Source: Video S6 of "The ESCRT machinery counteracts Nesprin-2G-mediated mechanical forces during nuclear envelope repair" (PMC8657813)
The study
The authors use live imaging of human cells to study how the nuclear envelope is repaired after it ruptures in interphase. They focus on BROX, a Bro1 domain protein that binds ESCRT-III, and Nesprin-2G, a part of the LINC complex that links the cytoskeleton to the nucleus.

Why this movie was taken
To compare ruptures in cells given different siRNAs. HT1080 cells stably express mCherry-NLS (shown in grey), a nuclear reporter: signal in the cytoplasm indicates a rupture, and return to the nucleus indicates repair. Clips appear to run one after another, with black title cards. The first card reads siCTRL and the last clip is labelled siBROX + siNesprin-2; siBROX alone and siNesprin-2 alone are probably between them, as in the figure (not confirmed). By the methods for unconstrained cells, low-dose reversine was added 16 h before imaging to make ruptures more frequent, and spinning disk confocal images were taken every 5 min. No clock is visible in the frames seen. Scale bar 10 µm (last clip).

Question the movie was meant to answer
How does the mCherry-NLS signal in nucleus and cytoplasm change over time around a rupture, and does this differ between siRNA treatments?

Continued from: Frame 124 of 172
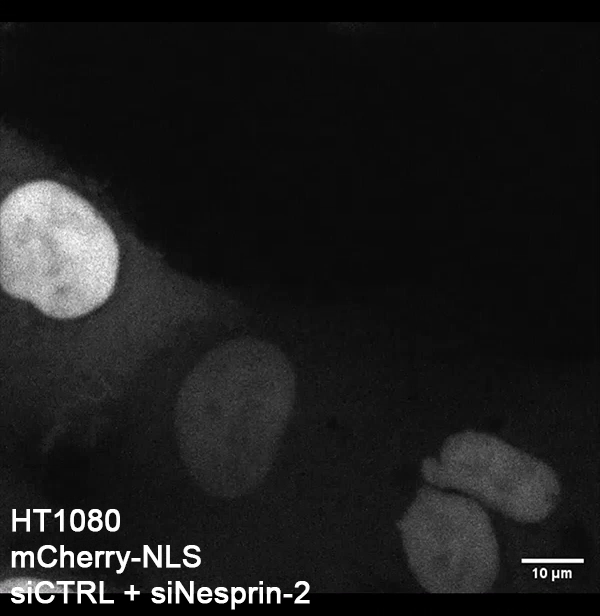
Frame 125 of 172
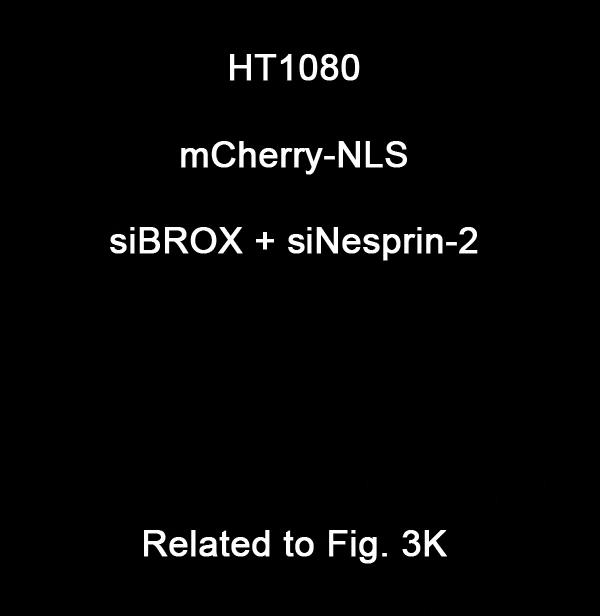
The siCTRL + siNesprin-2 clip ends with five ruptures in three nuclei, each followed by an early return of mCherry-NLS. Two nuclei broke twice; the last, oval nucleus is still only partly refilled, so its full recovery was not seen. Nesprin-2 therefore looks dispensable for starting to reseal when BROX is presumably present, although refilling to half took 25-30 min or more where it could be followed, no faster than the control. The repeated breaches give no sign that lowering Nesprin-2 protected these nuclei, but one field under reversine cannot measure rupture rate.

No cell is in view now; the card confirms that the next HT1080 cells received siBROX + siNesprin-2. If BROX mainly relieves Nesprin-2-borne actin pull on the wound, removing both should leave import prompt, within about 10-15 min of the leak. If BROX helps ESCRT-III close the hole independently of that pull, return should be slow. The comparison is weak in advance, because the one siBROX rupture seen so far recovered about as fast as the control, so there is no delay on screen for Nesprin-2 loss to relieve.

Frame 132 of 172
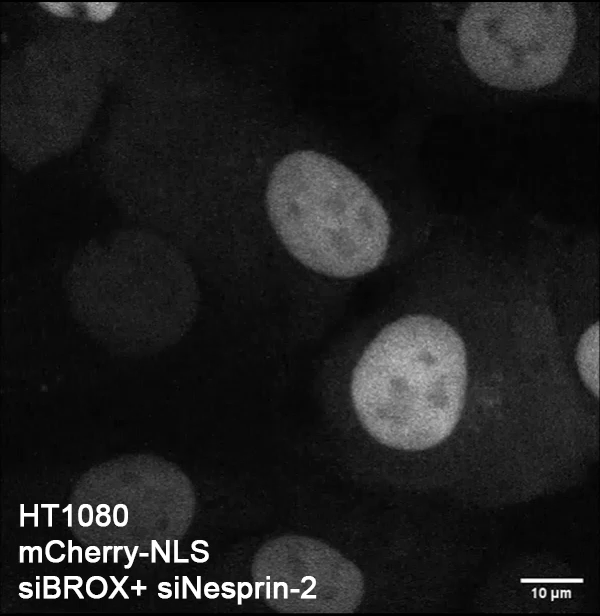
With both BROX and Nesprin-2 targeted, these HT1080 envelopes can still hold a gradient. The two central nuclei and most of their neighbours concentrate mCherry-NLS well above the cytoplasm, so import and the resting barrier survive whatever depletion was achieved. This is the clip's baseline, and one time point cannot score a rupture.

The brighter central nucleus sits in a broad, faintly labelled cytoplasm. That probably reflects high expression, but a late stage of refilling after an earlier leak would look similar. The two dim bodies on the left are about as large as the other nuclei and have little reporter around them, so low expression or poor focus is likelier than a fresh spill.

Both central nuclei are smooth ovals without an evident bud, although the partly visible nucleus at the upper left edge is lobed, perhaps from missegregation under reversine. If either central nucleus ruptures, the delay before its reporter returns can be set against the control and siBROX nuclei, provided the cell stays spread and does not divide.

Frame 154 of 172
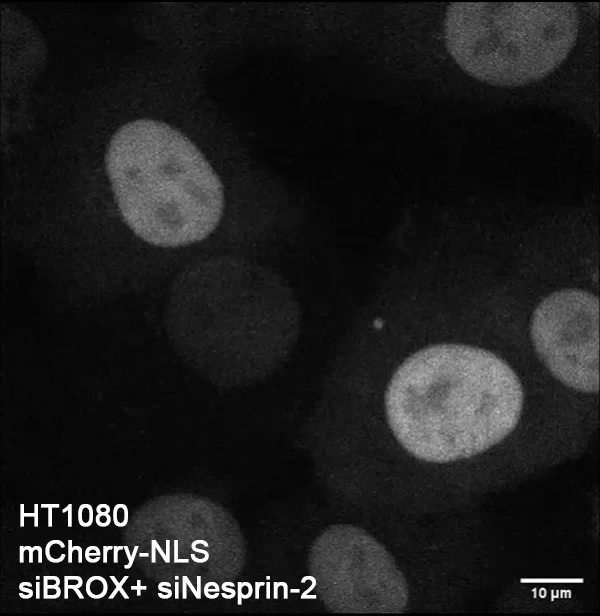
With BROX and Nesprin-2 both targeted, the upper central nucleus ruptures and recovers promptly. It holds mCherry-NLS through frame 138, but at frame 139 the reporter has spread through a broad cytoplasm, leaving the nucleus barely discernible. Its outline is back at frame 140, half of the lost contrast by about frame 142, and by frame 144 it is near its earlier brightness as the cytoplasm darkens. The spread cell and single returning nucleus argue strongly against mitosis. At 5 min per frame, import resumed within about 5-10 min, half recovery took about 15 min and nearly full recovery about 25 min, as fast as the control or slightly faster.

This fits the idea that, without Nesprin-2-borne pull, ESCRT-III can close the wound without full BROX. It does not demonstrate rescue, because the siBROX rupture in this movie also recovered in about 30 min, and one rupture with possible residual protein limits the inference.

The repaired nucleus then travels leftward without leaking, and the brighter nucleus loses a shallow indentation while staying sealed. The dim nucleus beside them never refills, supporting low expression.

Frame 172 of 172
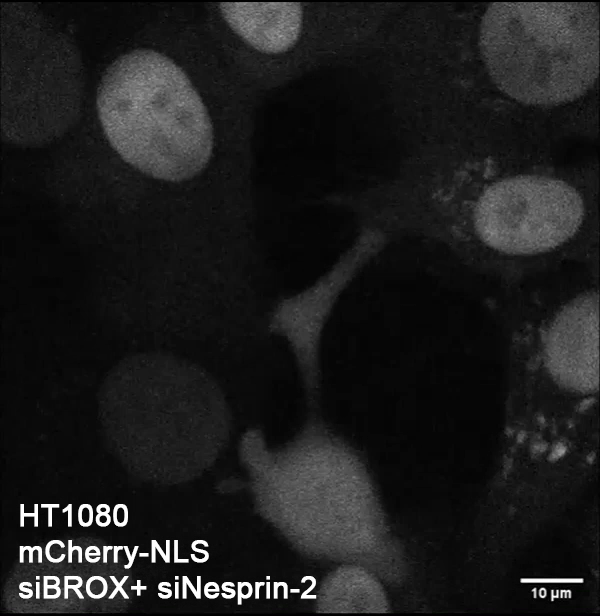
The repaired nucleus at the upper left stays sealed to the end: it keeps mCherry-NLS about 90 min beyond the last note (at 5 min per frame) while its cell moves. With BROX and Nesprin-2 both targeted, the closure is therefore durable as well as prompt.

The brighter cell to its right probably enters mitosis. Its nucleus is intact at frame 157, but at frame 158 the reporter fills a still-spread cell with no nuclear edge, and from frame 159 the cell retracts into a compact body trailing thin tails. Complete release followed by drawing-in resembles the cells that divided in the siBROX clip. Yet no chromosomes are visible, and no daughters or nuclei appear by frame 172, 70 min later, whereas the siBROX division showed two bodies about 40 min after release. A prolonged mitosis would explain this; an unrepaired rupture with contraction, or a dying cell, remains possible. It should not be counted as a failed repair.

Taken together, the clips show early resealing in all four conditions, with durable closure wherever one was followed long enough except for two repeat breaches under siNesprin-2. They do not by themselves show that BROX loss delays repair, so rescue by lowering Nesprin-2 cannot be judged from these cells.

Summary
HT1080 cells concentrate mCherry-NLS in the nucleus by import through pores, which works only while the envelope is sealed. A breach lets the reporter equilibrate quickly; its return reports closure plus subsequent import. At 5 min per frame (assumed), the control nucleus leaked at frame 23, reappeared at frame 24, was half refilled by about frame 26 and nearly full by frame 30, about 35 min later, then stayed sealed. In siBROX, a budded nucleus leaked partly at frame 62, was half refilled by about frame 65 and nearly full by frame 68, about 30 min later. The notched siBROX cell divided: it released reporter at frame 53, became two bodies at frame 61, and formed two nuclei by frames 66-67. With siNesprin-2, three nuclei ruptured five times (frames 87, 103, 110 twice, 123); each began refilling within about 5-15 min, and half recovery took 25-30 min or more where it could be followed. With both siRNAs, one nucleus leaked at frame 139, was half refilled by frame 142 and nearly full by frame 144. A second cell released its reporter at frame 158, contracted and showed no nucleus by frame 172, probably in mitosis.

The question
The movie answers the first part. Around a rupture, nuclear mCherry-NLS falls within one frame as cytoplasmic signal rises, then returns over five or more frames as the cytoplasm darkens. For the treatments, no clear difference in recovery separates the example nuclei: siCTRL (frames 23-30), siBROX (frames 62-68) and the double knockdown (frames 139-144) are similar, and siNesprin-2 is, if anything, slower to refill (frames 87-97, 103-109). A BROX-dependent delay, and its relief by Nesprin-2 loss, is therefore not demonstrated here. In a companion recording from the same study, one siBROX nucleus refilled more slowly than its control, so the movie's single, partial siBROX leak may not be typical. Knockdown, BROX, ESCRT-III and actin are not visible, so mechanism is inferred.

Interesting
1. Two adjacent nuclei in the siNesprin-2 clip leaked together at frame 110, each for the second time. A dark border between them suggests two cells, so a shared push or contraction may have reopened weak, recently repaired envelopes. The coincidence is clear; its cause is a guess. A membrane marker with myosin II inhibition would test this.

2. Buds accompany several ruptures: they are lost around the leaks at frames 62 and 87, while a knob appears at frame 102, just before the leak at frame 103, and refills afterwards. A nub and a small point also precede later leaks. I am moderately sure of the association in time, but not the site. HT1080 blebs are reported to be rupture-prone [PMC12669966]. Lamin B1 with a cGAS or BAF reporter would locate the holes and help tell blebs from micronuclei.

3. Mitosis can pass for slow repair in this assay. The dividing siBROX cell stayed without a visible nucleus for about an hour, and its daughters formed a lobed nucleus and one with a probable micronucleus. The unrecovered double-knockdown cell may be a longer mitosis, but rupture or death is not excluded. A chromatin marker and longer imaging would separate these.

